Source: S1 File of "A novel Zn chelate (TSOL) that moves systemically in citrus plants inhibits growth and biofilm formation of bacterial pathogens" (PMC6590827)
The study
The authors test a zinc chelate, TSOL, against Xanthomonas citri subsp. citri (Xcc, strain 306, the cause of citrus canker) and Liberibacter crescens, in batch cultures and in microfluidic chambers that mimic the flow in plant vessels.

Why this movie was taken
It is the control recording for Xcc, with no TSOL. Two parallel channels (upper and lower), each labelled "SB medium", received Xcc cells and then plain growth medium at a constant 0.05 µL/min. Channels are 80 µm wide and 50 µm deep. Greyscale transmitted light on an inverted microscope with phase-contrast and DIC optics (which one was used here is not stated); no fluorescent marker. The paper gives one image per minute for Xcc, but the printed clock and 43 frames imply about 15 min between frames in this file. The clock runs from 04:20 (apparently min:s) to 10:34:21 (h:min:s). Scale bar 50 µm. Flow direction is not stated.

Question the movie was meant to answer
What do Xcc cells on the channel walls do over time under constant flow of untreated medium, and do the two channels behave alike?

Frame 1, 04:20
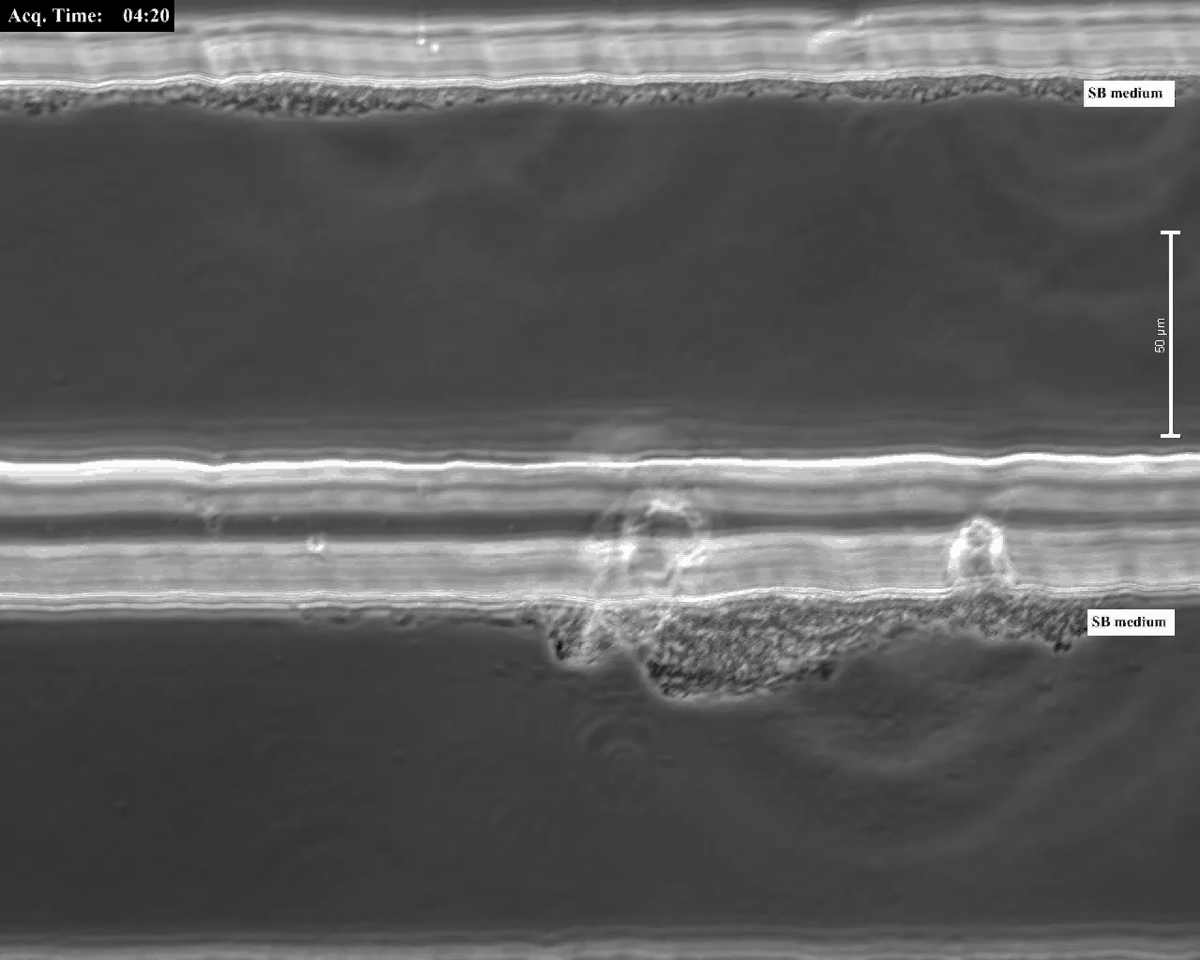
Xanthomonas citri is a Gram-negative rod that swims with a polar flagellum. In other work it attaches with type IV pili, which strain 306 carries in working form (PMC4804567), and other adhesins, then embeds itself in a matrix rich in the polysaccharide xanthan. On a vessel wall, such a biofilm lets cells hold their place while passing fluid brings nutrients and oxygen and carries off waste and loose cells. Here the set flow works out to a mean of about 0.2 mm/s, so unattached cells should cross this view in about a second or two. Lasting gain on a wall must come from division of attached cells or capture of new ones, set against detachment. This control asks how that balance runs without zinc.

Both channels are already colonised, so attachment began before this recording. In the upper channel the cells form a thin, nearly continuous layer along one wall, roughly 3–9 µm deep and about 5 µm on average. In the lower channel they are patchier: sparse along one stretch, then packed into a mound reaching about 25 µm into the lumen. The granular texture fits crowded rods; any matrix is unlabelled and only inferred. The opposite walls look bare, apart from one faint hazy spot in the upper channel, and the lumens are nearly clear, so the visible population is mostly wall-bound. The channels therefore start unequal, which matters when comparing them later.

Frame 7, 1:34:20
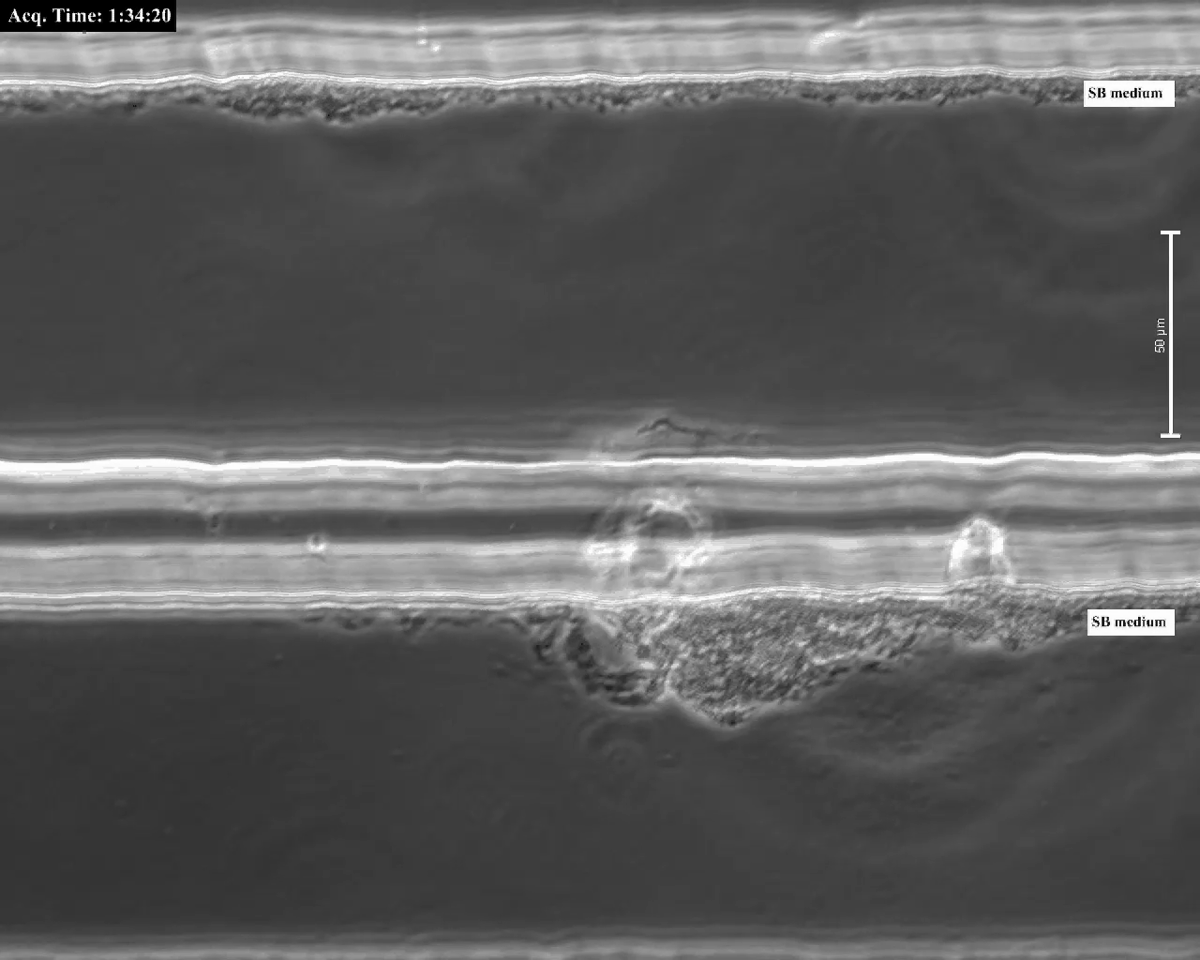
The attached Xcc gain ground under flow in both channels, but the biofilm behaves as a soft body that is also reshaped and probably torn. In the lower channel the main mound reaches about 32 µm into the lumen, and the smaller lobe beside it advances from roughly 16 to 26 µm, closing the cleft between them. This mostly gradual expansion fits division within the packed mass, though capture of passing cells could add to it.

In the last 15 minutes the small lobe abruptly opens, leaving a smooth space behind a dark rim of cells, while the main mound's tip shifts along the channel. Shear probably peeled or folded a poorly anchored part; loss of a clump is possible but not seen.

The upper layer thickens only slightly. A strand about 25–30 µm long emerges beside its opposite wall. That wall may not have been bare: haze there earlier could have been out-of-focus cells.

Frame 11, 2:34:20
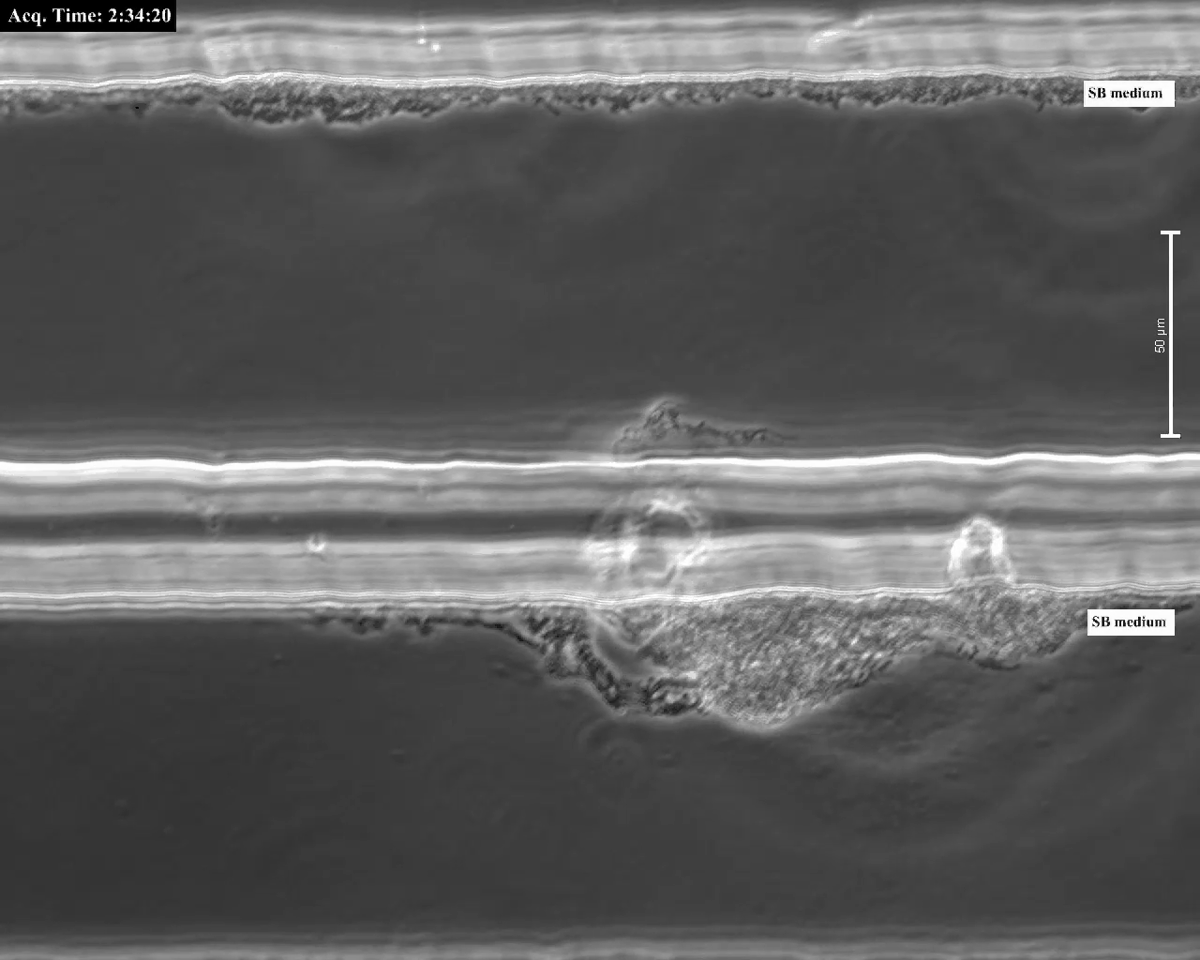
The Xcc biofilm keeps growing where it is anchored while its larger masses creep along the wall. In the lower channel the main mound stays about 32 µm deep, but its tip moves roughly 10 µm away from the sparse stretch. The opened lobe shifts with it, its cell rim drawing out into a slanting band that leans on the mound. The steady, shared drift fits a cohesive, matrix-bound mass yielding to shear, with flow probably in that direction, though uneven growth could also push the tip. The rim has held and the hollow remains, so the earlier tear did not lead to wholesale loss of the lobe.

Beyond the mound, a secondary bulge rounds up from about 15 to 19 µm, probably by division. In the upper channel the strand gradually becomes a peaked, branching cluster about 40 µm long, by division, capture of passing cells, or both. The layer opposite gains only about 0.7 µm on average, but that is some 13% of its depth in an hour and is spread along most of its length. This slow, even gain fits division of firmly held cells with little net loss.

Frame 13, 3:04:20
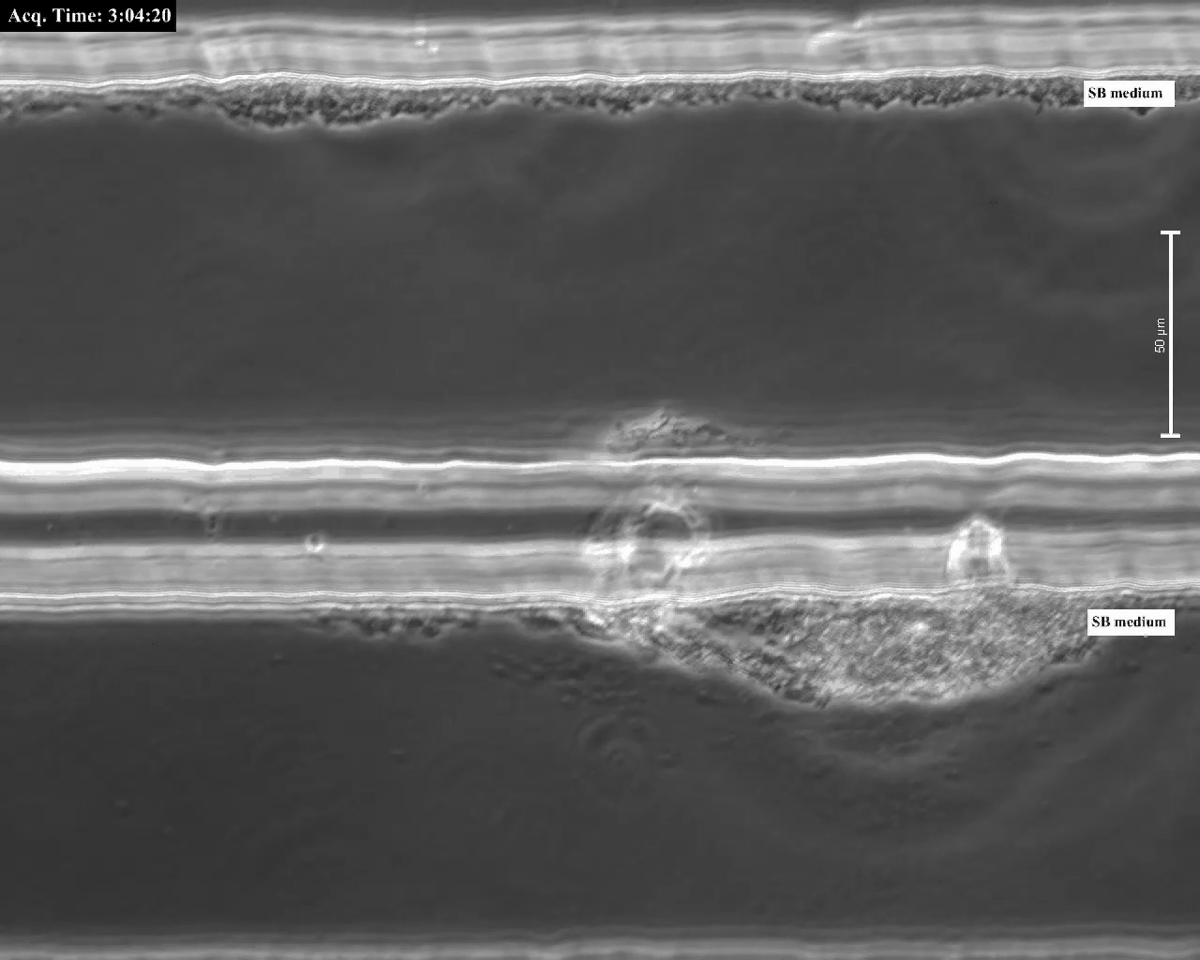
The lower-channel Xcc biofilm yields to the flow in one abrupt step and consolidates. For the first 15 minutes the main mound barely moves, while the hollow behind its cell rim narrows. In the next 15 its deepest part shifts about 30 µm along the wall into the secondary bulge. The cleft between them disappears, leaving one smooth dome about 29 µm deep with a tapering tail where the rim collapsed.

Division is probably too slow to do this in minutes, so shear most likely made weakly anchored cells slide or roll while the matrix held them together. The overall profile area is roughly unchanged, which favours redistribution over major loss, and the direction strengthens the inferred flow direction. Faint cells now appear where the rim stood, probably a remnant stuck to the channel floor or roof.

In the upper channel the branching cluster loses its peak and flattens by about 3 µm, while the opposite layer keeps its place and gains about half a micrometre.

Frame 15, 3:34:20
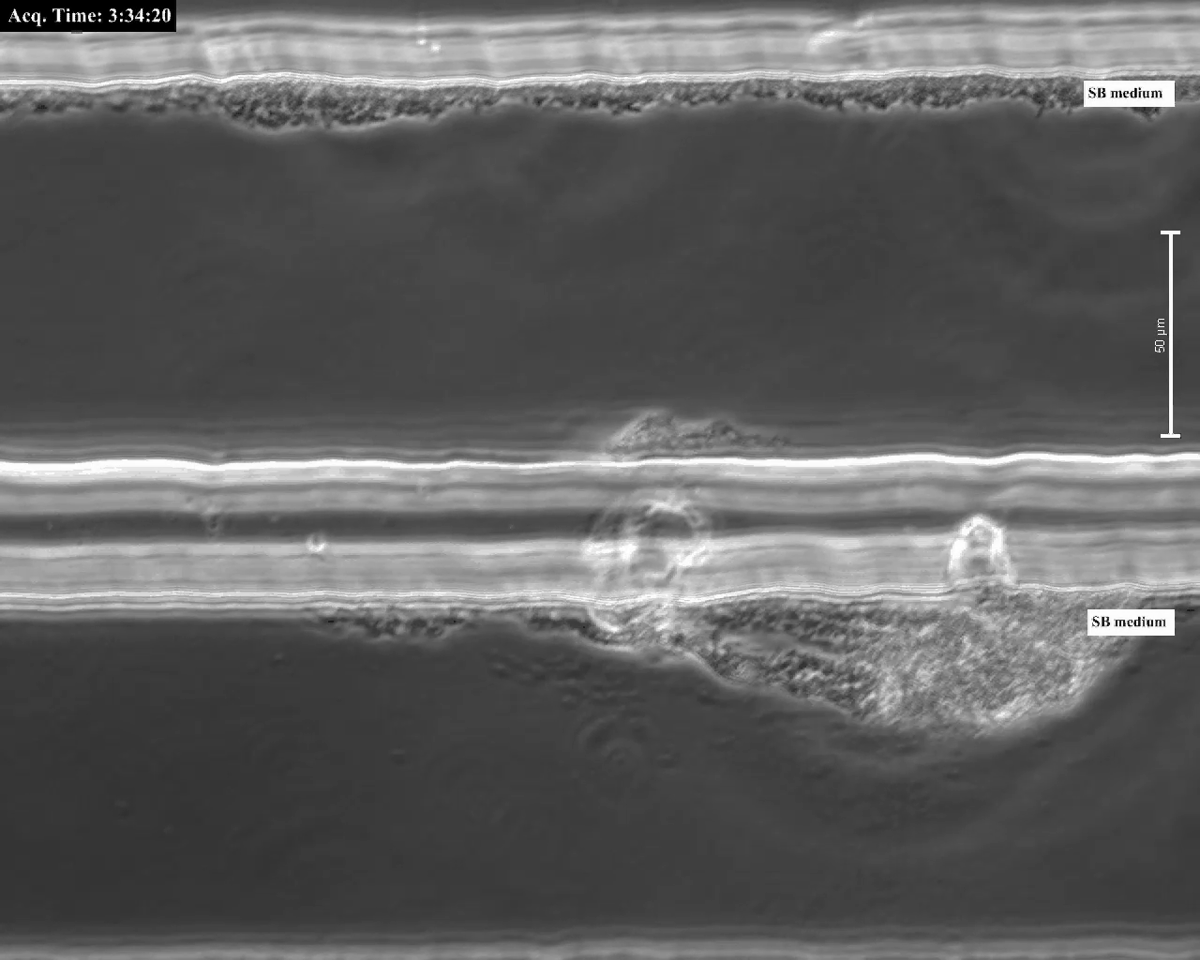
The lower-channel Xcc mass keeps creeping in the inferred downstream direction, now gradually and with growth added. The dome deepens from about 28 to 31 to 35 µm, its deepest part advances roughly 15–20 µm and its leading face steepens, while the trailing end stays anchored. The tail is drawn out as the boundary between its coarser cells and the dome moves about 14 µm the same way, as expected of a viscoelastic, matrix-bound body under shear. A thin, cell-poor slit lengthens in the tail, so the earlier collapse of the rim had not fully closed the hollow.

The profile area rises by roughly a fifth. Division probably contributes, but capture of cells or material shifting in from other depths could too. Since flow rate is fixed, the narrower lumen should raise shear on the dome.

In the upper channel the small cluster settles a further 1–2 µm and becomes two-lobed; the opposite layer gains about 0.4 µm.

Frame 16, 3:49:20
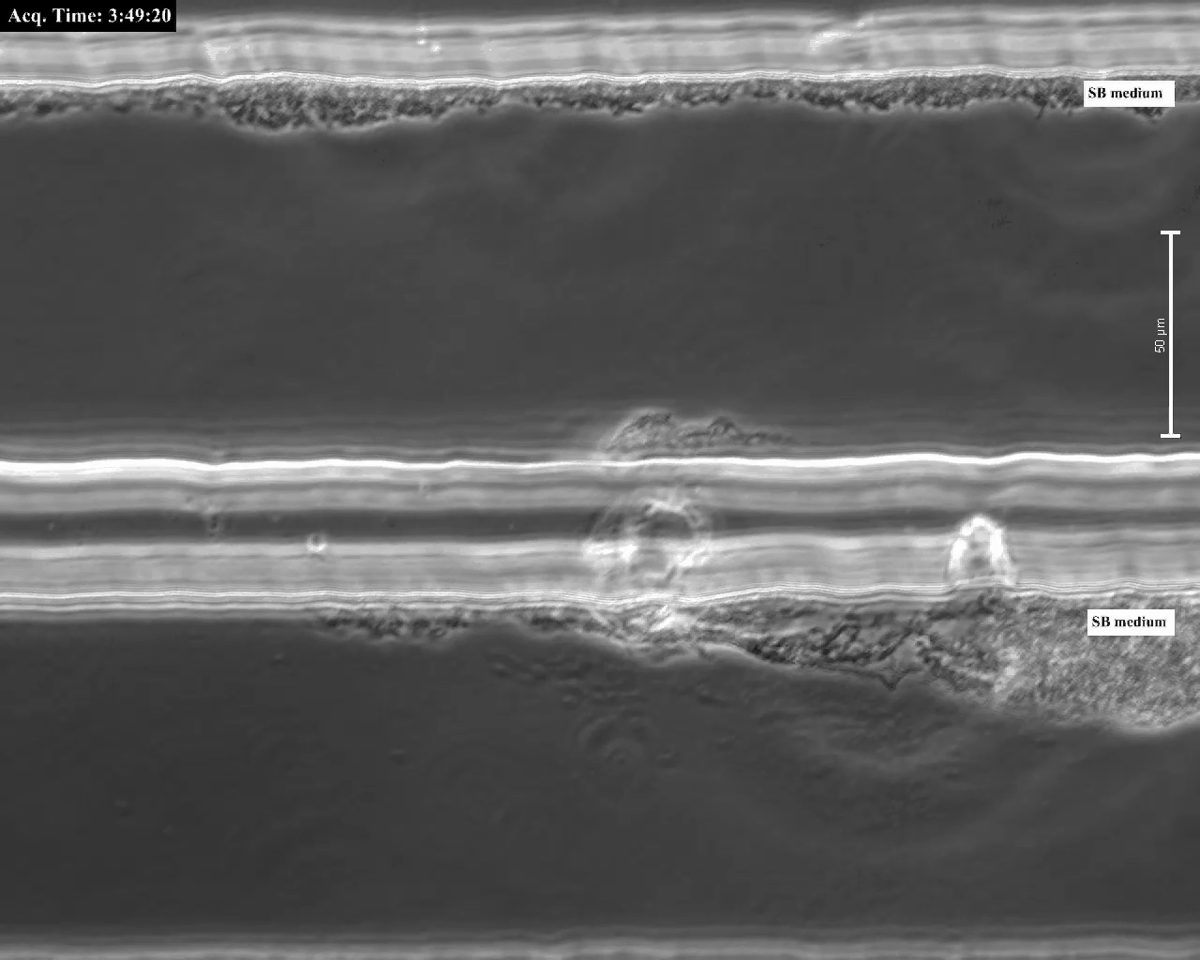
The lower-channel Xcc mass yields again: its slow creep gives way to a large downstream slide, and its upstream tail is stretched until it opens. The dome's deepest part moves roughly 40–45 µm along the wall in 15 minutes, several times its recent pace, while keeping a depth of about 33–35 µm. Its leading side now lies beyond the view, so whether any cells broke away there cannot be judged.

The tail's upstream end stays in place, but its boundary with the dome shifts about 30 µm. Between them, the former slit becomes a network of cell strands around cell-poor gaps, with a ragged, thinner margin. This fits an anchored biofilm pulled beyond its elastic limit, with matrix probably holding the strands together. Free cells would be swept off within seconds, so the dome must still be tethered or adhering to the wall. Division alone could not move it this far.

The upper channel's layer and two-lobed cluster change little.

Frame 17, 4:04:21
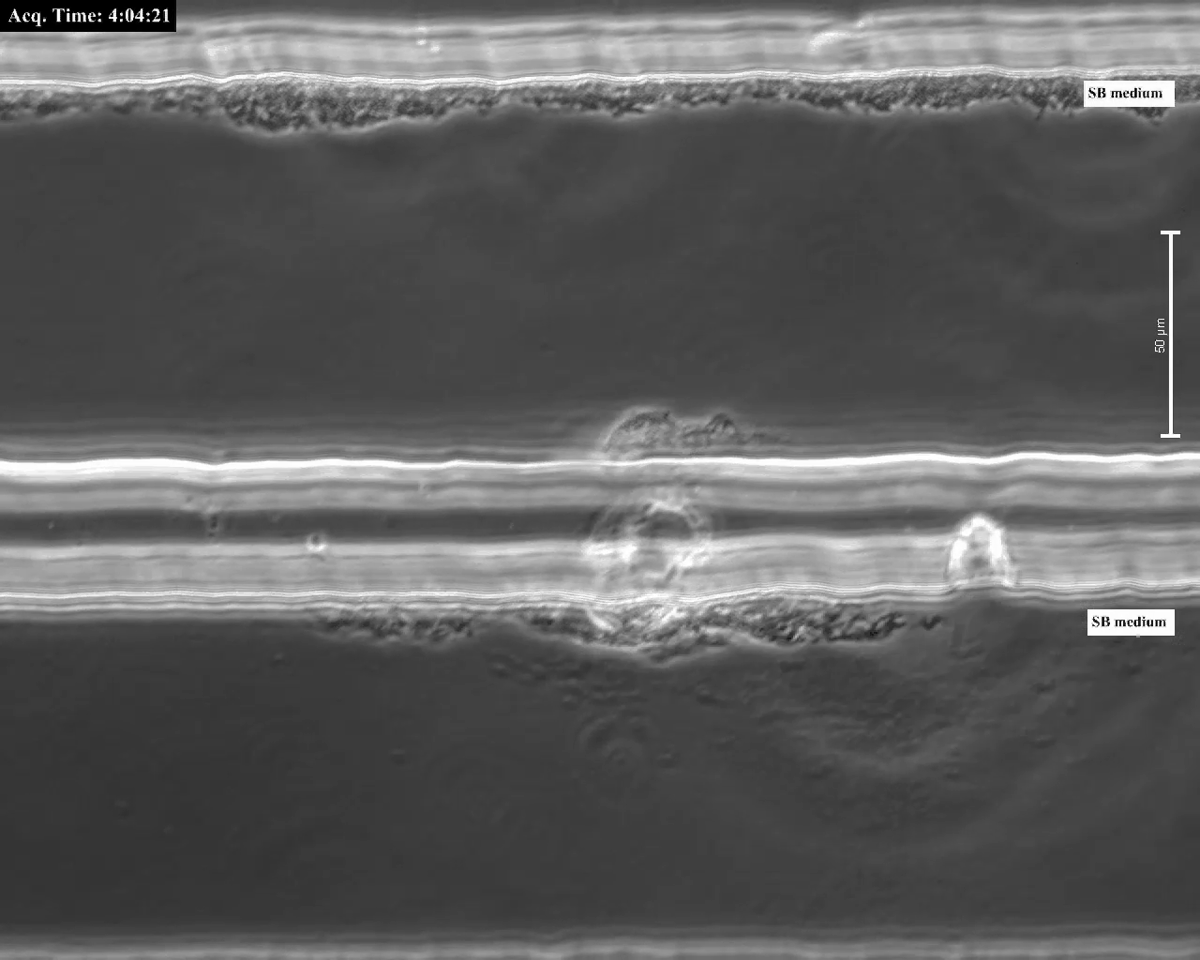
The lower-channel Xcc biofilm now fails and sloughs. The dome leaves the view within 15 minutes, and at least 60 µm of wall where it sat is almost bare. The break lies in the stretched, gap-filled tail, as expected if that was the weakest link. The clean wall means the dome's own adhesion failed too, so the tail was probably its main tether. Its exit fits the inferred flow direction, but whether it was carried off or lodged just downstream cannot be seen.

The anchored stub stays and is more compact. Its strands and ragged margin have gone, and its depth falls from roughly 17–21 to about 12 µm. Elastic recoil after the load was released would explain this, though some cells probably left with the dome. The sparse upstream patches and the faint cells on the floor or roof persist, so loss is selective for the protruding mass. The wider lumen should lower local shear and leave survivors to regrow.

The upper channel's layer and cluster hold, with at most slight thickening.

